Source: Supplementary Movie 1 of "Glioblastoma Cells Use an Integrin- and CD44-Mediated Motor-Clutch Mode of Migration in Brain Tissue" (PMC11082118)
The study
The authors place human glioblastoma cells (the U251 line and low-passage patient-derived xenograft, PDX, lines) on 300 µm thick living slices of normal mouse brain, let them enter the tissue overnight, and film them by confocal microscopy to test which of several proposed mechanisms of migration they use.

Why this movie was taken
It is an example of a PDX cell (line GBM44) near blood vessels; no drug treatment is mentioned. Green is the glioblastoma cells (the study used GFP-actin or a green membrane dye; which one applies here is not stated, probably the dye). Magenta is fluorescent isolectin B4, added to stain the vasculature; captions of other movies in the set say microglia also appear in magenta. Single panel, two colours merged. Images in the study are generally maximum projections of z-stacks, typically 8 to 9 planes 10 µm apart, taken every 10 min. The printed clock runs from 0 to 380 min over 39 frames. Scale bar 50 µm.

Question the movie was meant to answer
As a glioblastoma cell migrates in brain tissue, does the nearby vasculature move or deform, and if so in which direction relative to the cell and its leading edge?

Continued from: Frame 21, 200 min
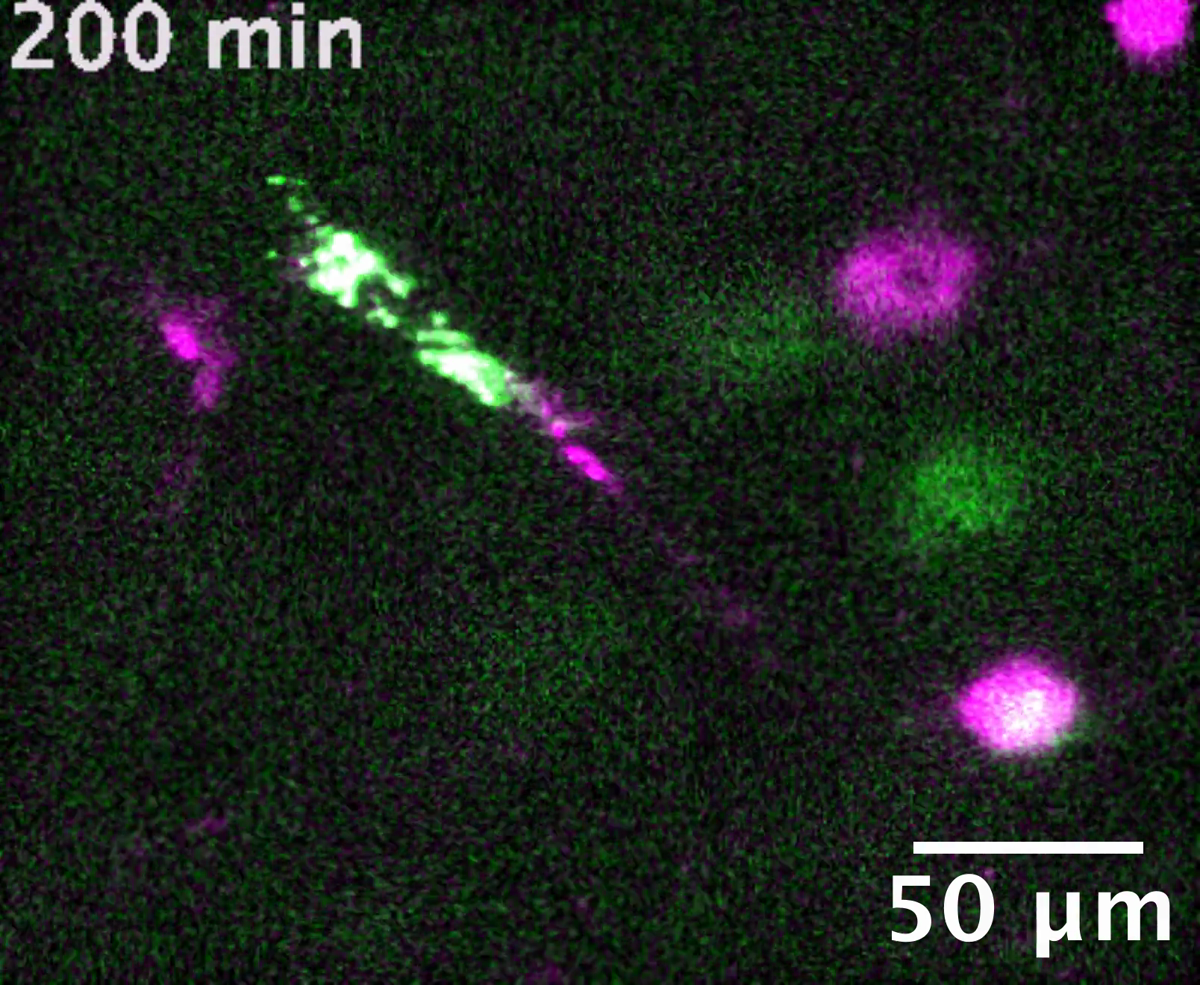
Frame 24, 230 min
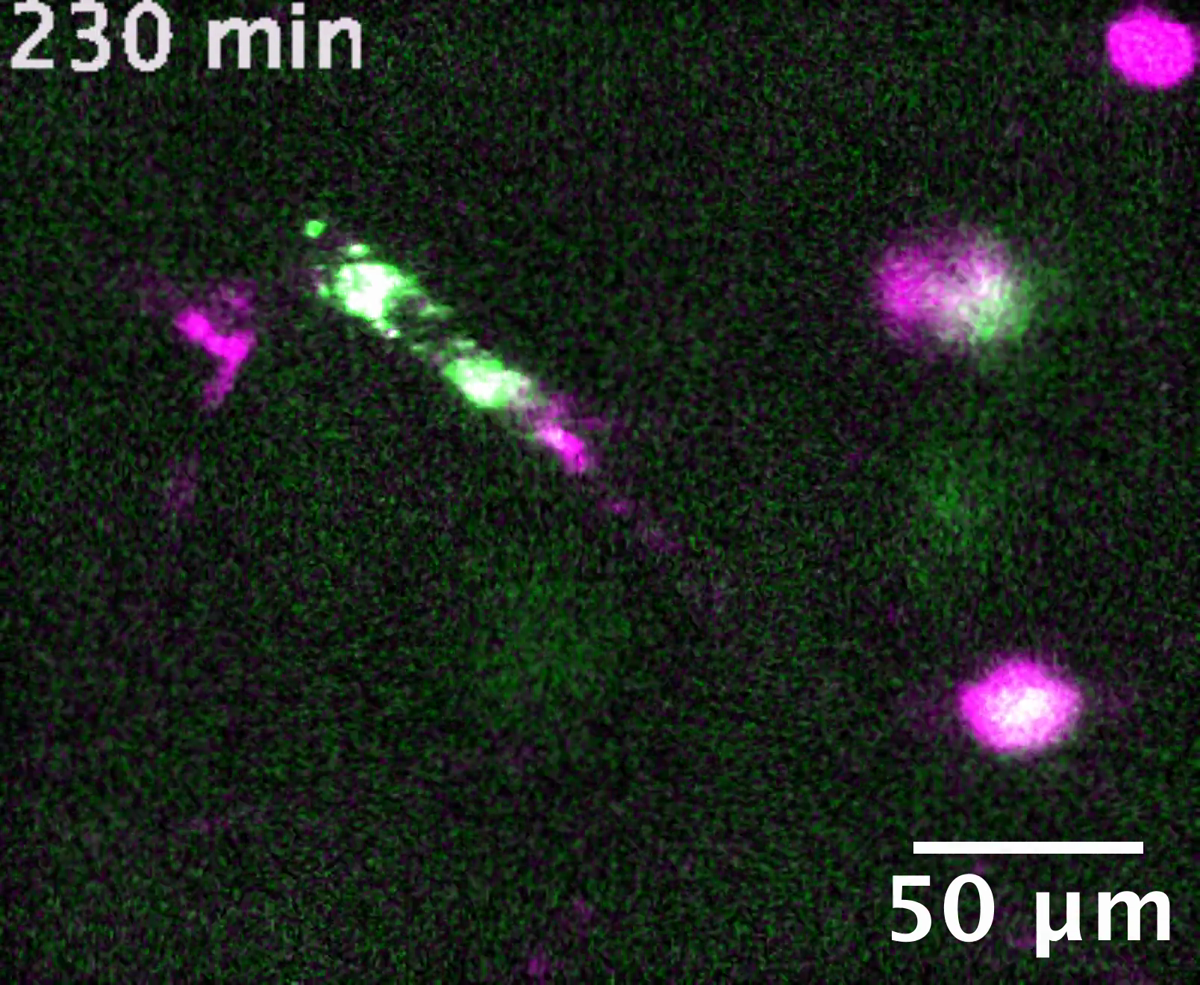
The granular cell re-engages and contracts, and the strand comes toward its front again. The near bright segment moves back about 8 µm by 210 min, then largely holds, and it merges with the folded side branch into a thick stub about 20 µm long pressed against the front, so slack strand is probably bunching up there. The fainter far marks keep creeping inward, about 7 µm overall. The cell's front gains only about 4 µm, but its trailing tip retracts about 13 µm, so the whole cell shortens by roughly 10 µm. Traction at the front with rear retraction fits a motor-clutch cycle. The strand's earlier retreat now looks more like temporary slippage or recoil than sustained pushing, though the two upper isolectin bodies also shift 6–7 µm in another direction while the lower one stays put.

The branched isolectin body behind the cell brightens and moves about 5 µm toward it, so my claim that it had been let go is less secure.

A dim tumour cell nears the upper isolectin body, and by 230 min bright tumour label overlaps that body's far side: either the same cell passing quickly or another entering focus.

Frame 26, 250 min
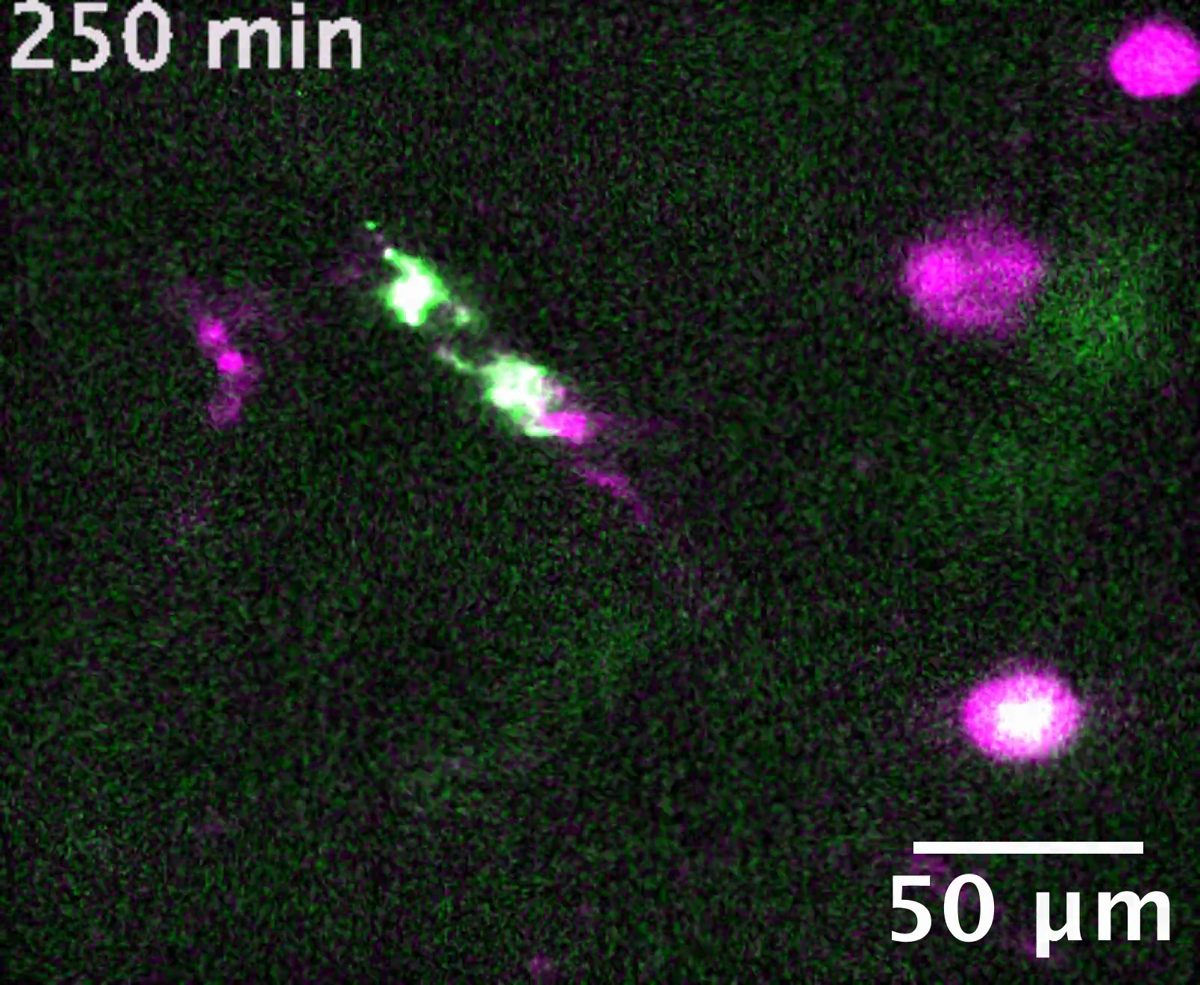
The granular cell completes another step along the strand it is already touching, with opposing movement consistent with traction at its leading edge. Its front mass advances about 7 µm over 20 min. The rear mass gains somewhat more, mostly in the second ten minutes, repeating the order of front advance, then rear catch-up. The two masses stay joined only by thin, granule-poor bridges, where the nucleus may lie.

The thick near segment of the strand yields only about 2 µm toward the cell, mostly before 240 min, as the front presses onto it and tumour label wraps along one side. The faint stretch beyond comes in by roughly 5 µm, though its end is indistinct. The strand is not driven ahead of the advancing front, which argues against pushing, but here most of the movement is the cell's.

Behind, the branched isolectin body changes shape without keeping pace. The upper isolectin body loses its overlapping tumour label by 240 min and shows two lobes, so the overlap was probably a passing cell rather than engulfment.

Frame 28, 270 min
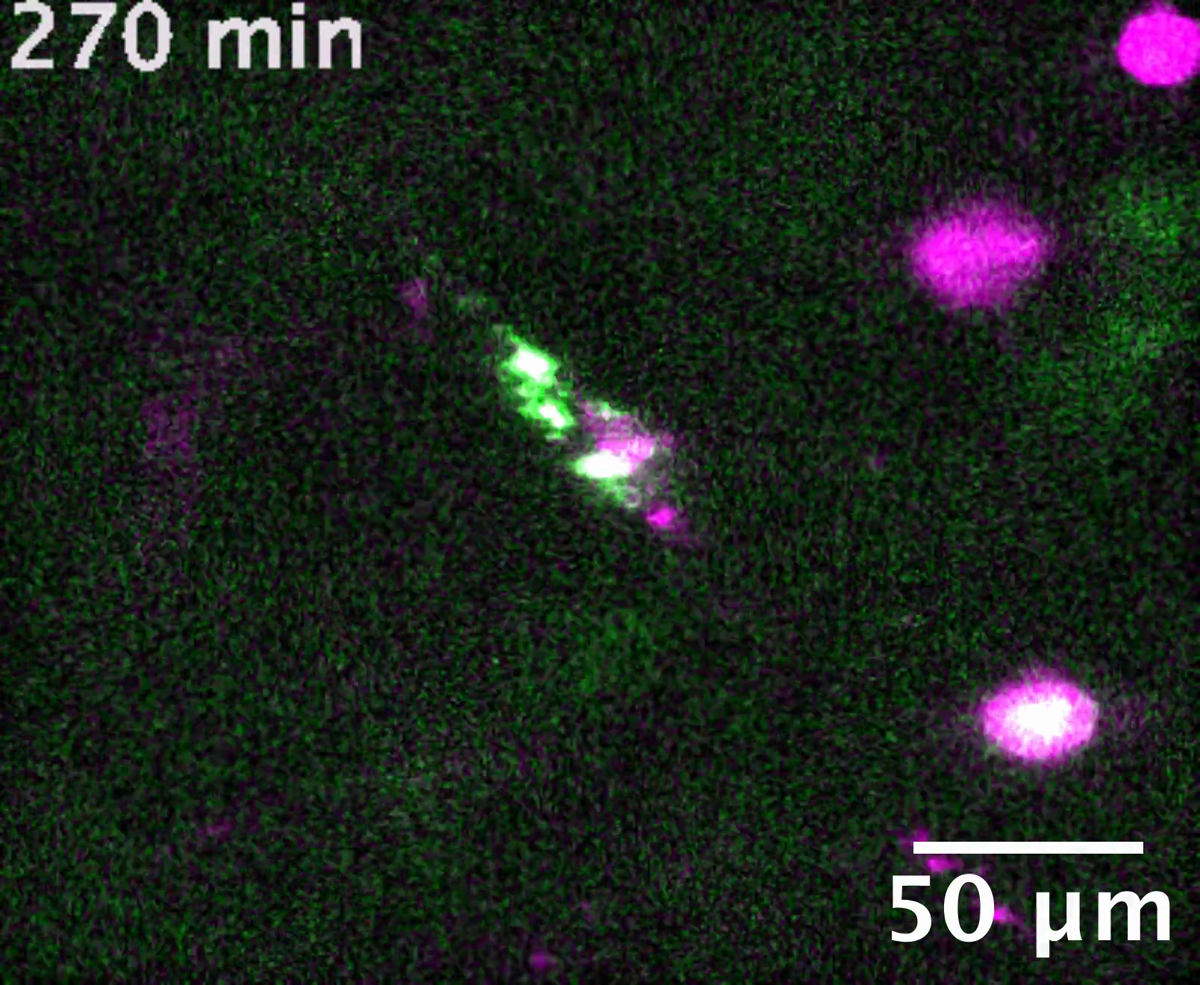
The granular cell makes its fastest advance so far, and the strand beside its front now moves forward with it, away from the cell's original position. Its front mass travels about 25 µm and its rear mass about 30 µm, mostly in the first ten minutes, so the body moves as a unit and shortens slightly. Meanwhile the strand's bright near segment shifts roughly 12 µm in the same direction, with the faint mark beyond it probably following. The large isolectin bodies move only 3–5 µm, too little to explain this.

This interval does not fit simple reeling in, and my argument against pushing at 250 min is weaker. Yet the front catches up with and slides alongside the segment, rather than only driving it ahead. Behind, the branched isolectin body fades into a smear displaced away from the cell, though focus may contribute. Probably the rear let go, freeing a loaded strand to recoil with the cell still attached. Pushing, or isolectin-positive material carried by the cell itself, remains possible.

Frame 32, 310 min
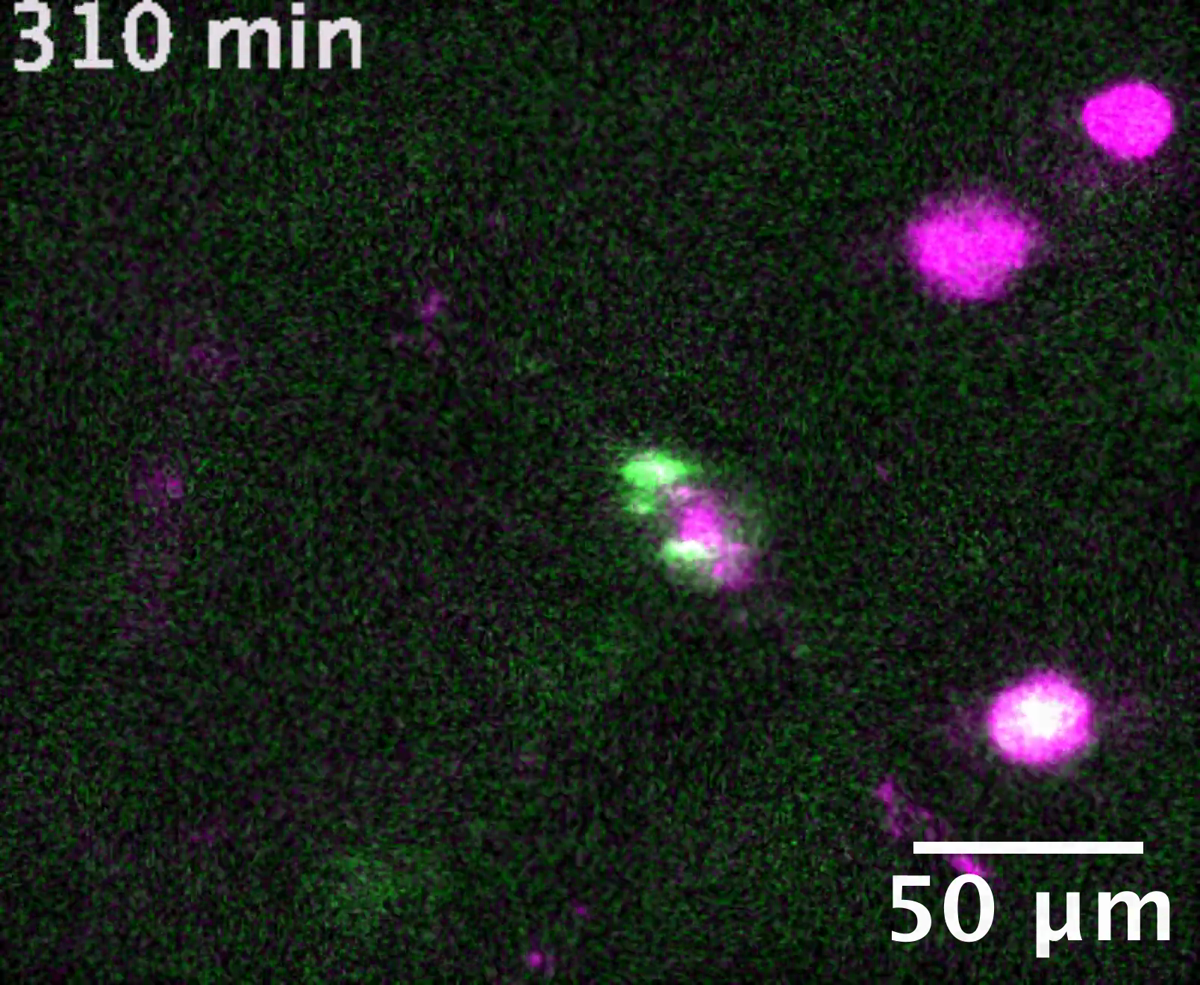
The granular cell keeps migrating while a second isolectin-positive strand, well ahead of its leading edge, moves toward it. This strand, probably a capillary, shifts about 13 µm straight toward the cell, mostly by 290 min. The lower isolectin body stays put and the middle one moves only 2–3 µm, so slice drift is unlikely. That direction favours traction over pushing, although no clear process is seen bridging the remaining gap of about 60 µm.

The cell's front gains about 26 µm, fastest in the first ten minutes, and its rear about 36 µm, so the body shortens, as expected if the rear contracts and releases.

The isolectin segment beside the front travels with it, about 23 µm at a nearly steady 0.6 µm/min, and is now a compact mass. Such sustained movement makes my recoil explanation at 270 min unlikely. The segment is probably being carried by, or belongs to, the cell, so it is no longer a reliable strain gauge, and a microglial identity remains possible.

The uppermost isolectin body moves about 17 µm independently, more like a motile microglia than a vessel.

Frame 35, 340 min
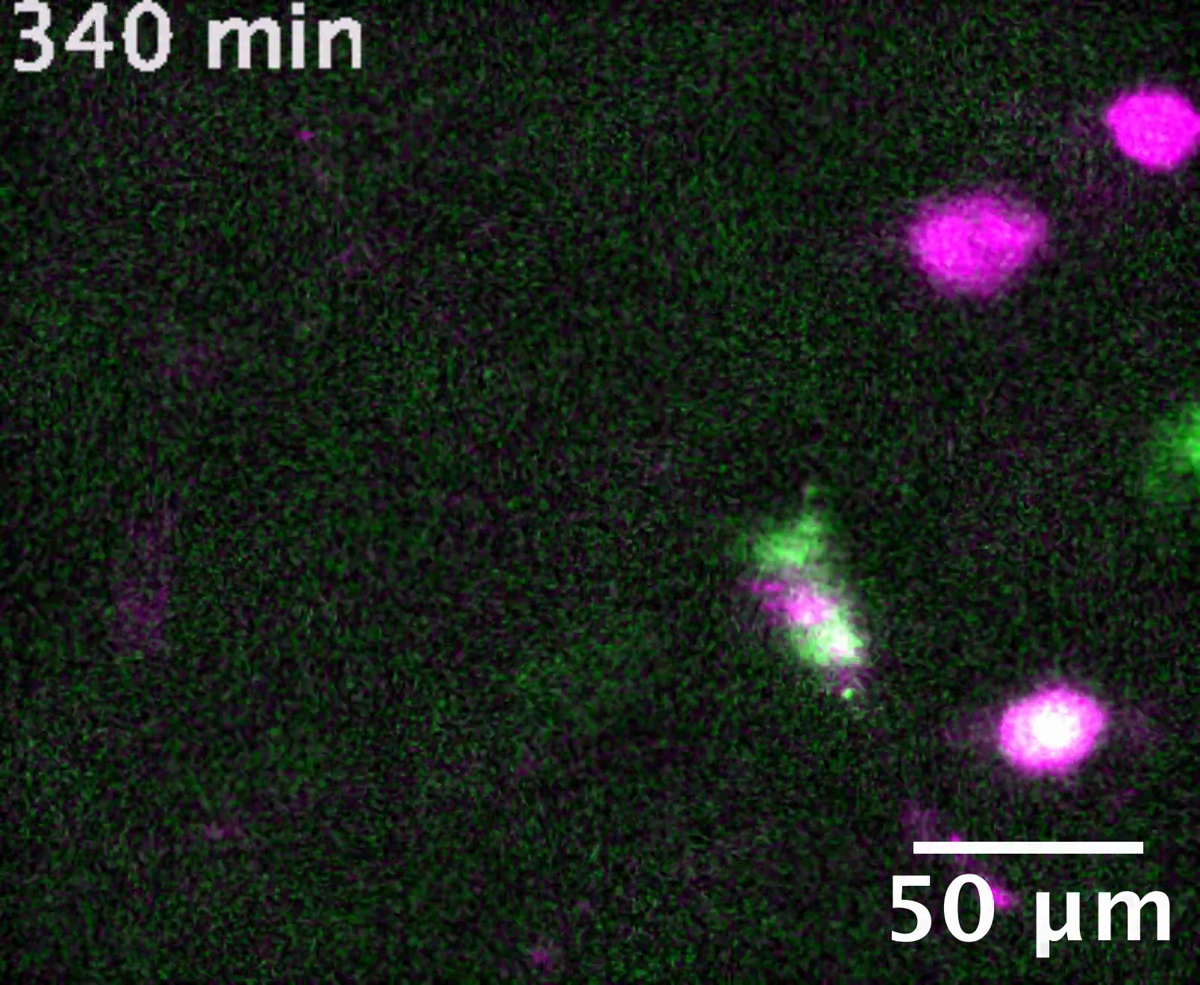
The granular cell surges forward, and the strand ahead of it now shifts away, opposite to what simple traction predicts. Front and rear both gain about 34 µm, over half of that between 320 and 330 min. The strand retreats about 10 µm, mostly in those same ten minutes. The nearby lower isolectin body moves only 3–4 µm that way, so shared tissue movement explains only part of it. My pulling reading at 310 min is therefore weaker: recoil after adhesions slip could explain the retreat, but so could pushing transmitted through the roughly 30 µm of tissue still between them.

A granule at the leading tip stays put from 330 min while the body closes on it, probably marking an anchored process. Behind the cell, a faint isolectin fragment moves rapidly away during the surge, possibly recoiling after rear release.

The isolectin mass keeps travelling between the cell's two tumour-labelled masses, strengthening the case that it is carried by the cell, or that the cell is a microglia carrying tumour label.

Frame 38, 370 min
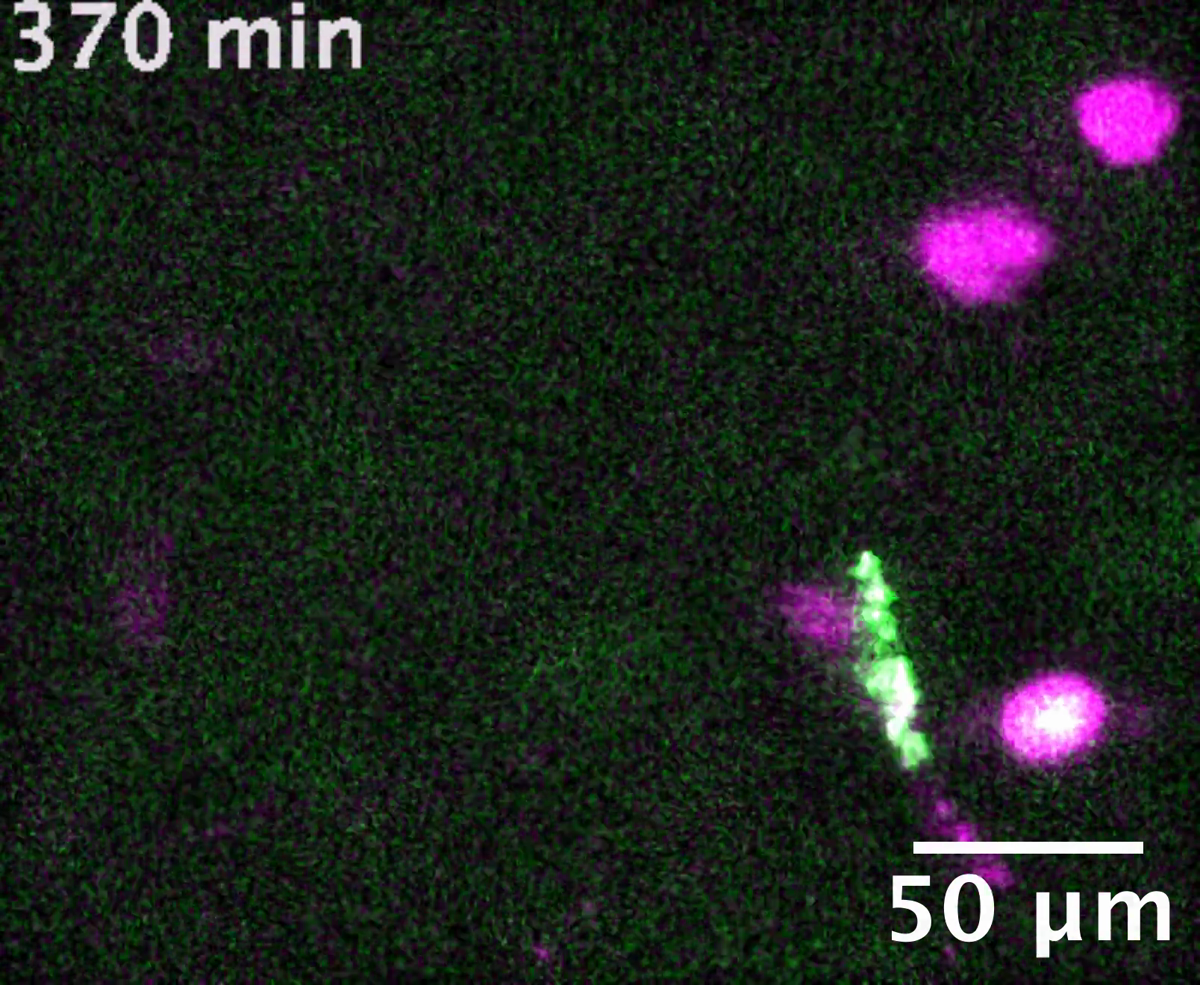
The granular cell remodels into a slender, aligned spindle and advances on the strand ahead of it, which shifts slightly back toward its leading edge. Front and rear each gain about 20 µm, more than half of it in the last ten minutes, so the cell migrates as a unit. A detached granule behind it at 360 min is probably a trailing remnant.

The strand's far spot moves about 5 µm toward the cell and its nearer spot about 2 µm. A faint isolectin link bridges the gap at 360 min, and by 370 min only about 9 µm remains. This leans toward traction and argues against sustained pushing, but the lower isolectin body shifts nearly 3 µm in a similar direction, so the net pull may be slight.

The isolectin mass moves only about 6 µm, slipping back briefly before 360 min, and ends up beside the cell's rear. My view that it is carried by the cell or belongs to it now looks less secure; probably the cell has slid past and loosened its hold on it. That weakens the microglial reading, although some isolectin overlap remains at the front.

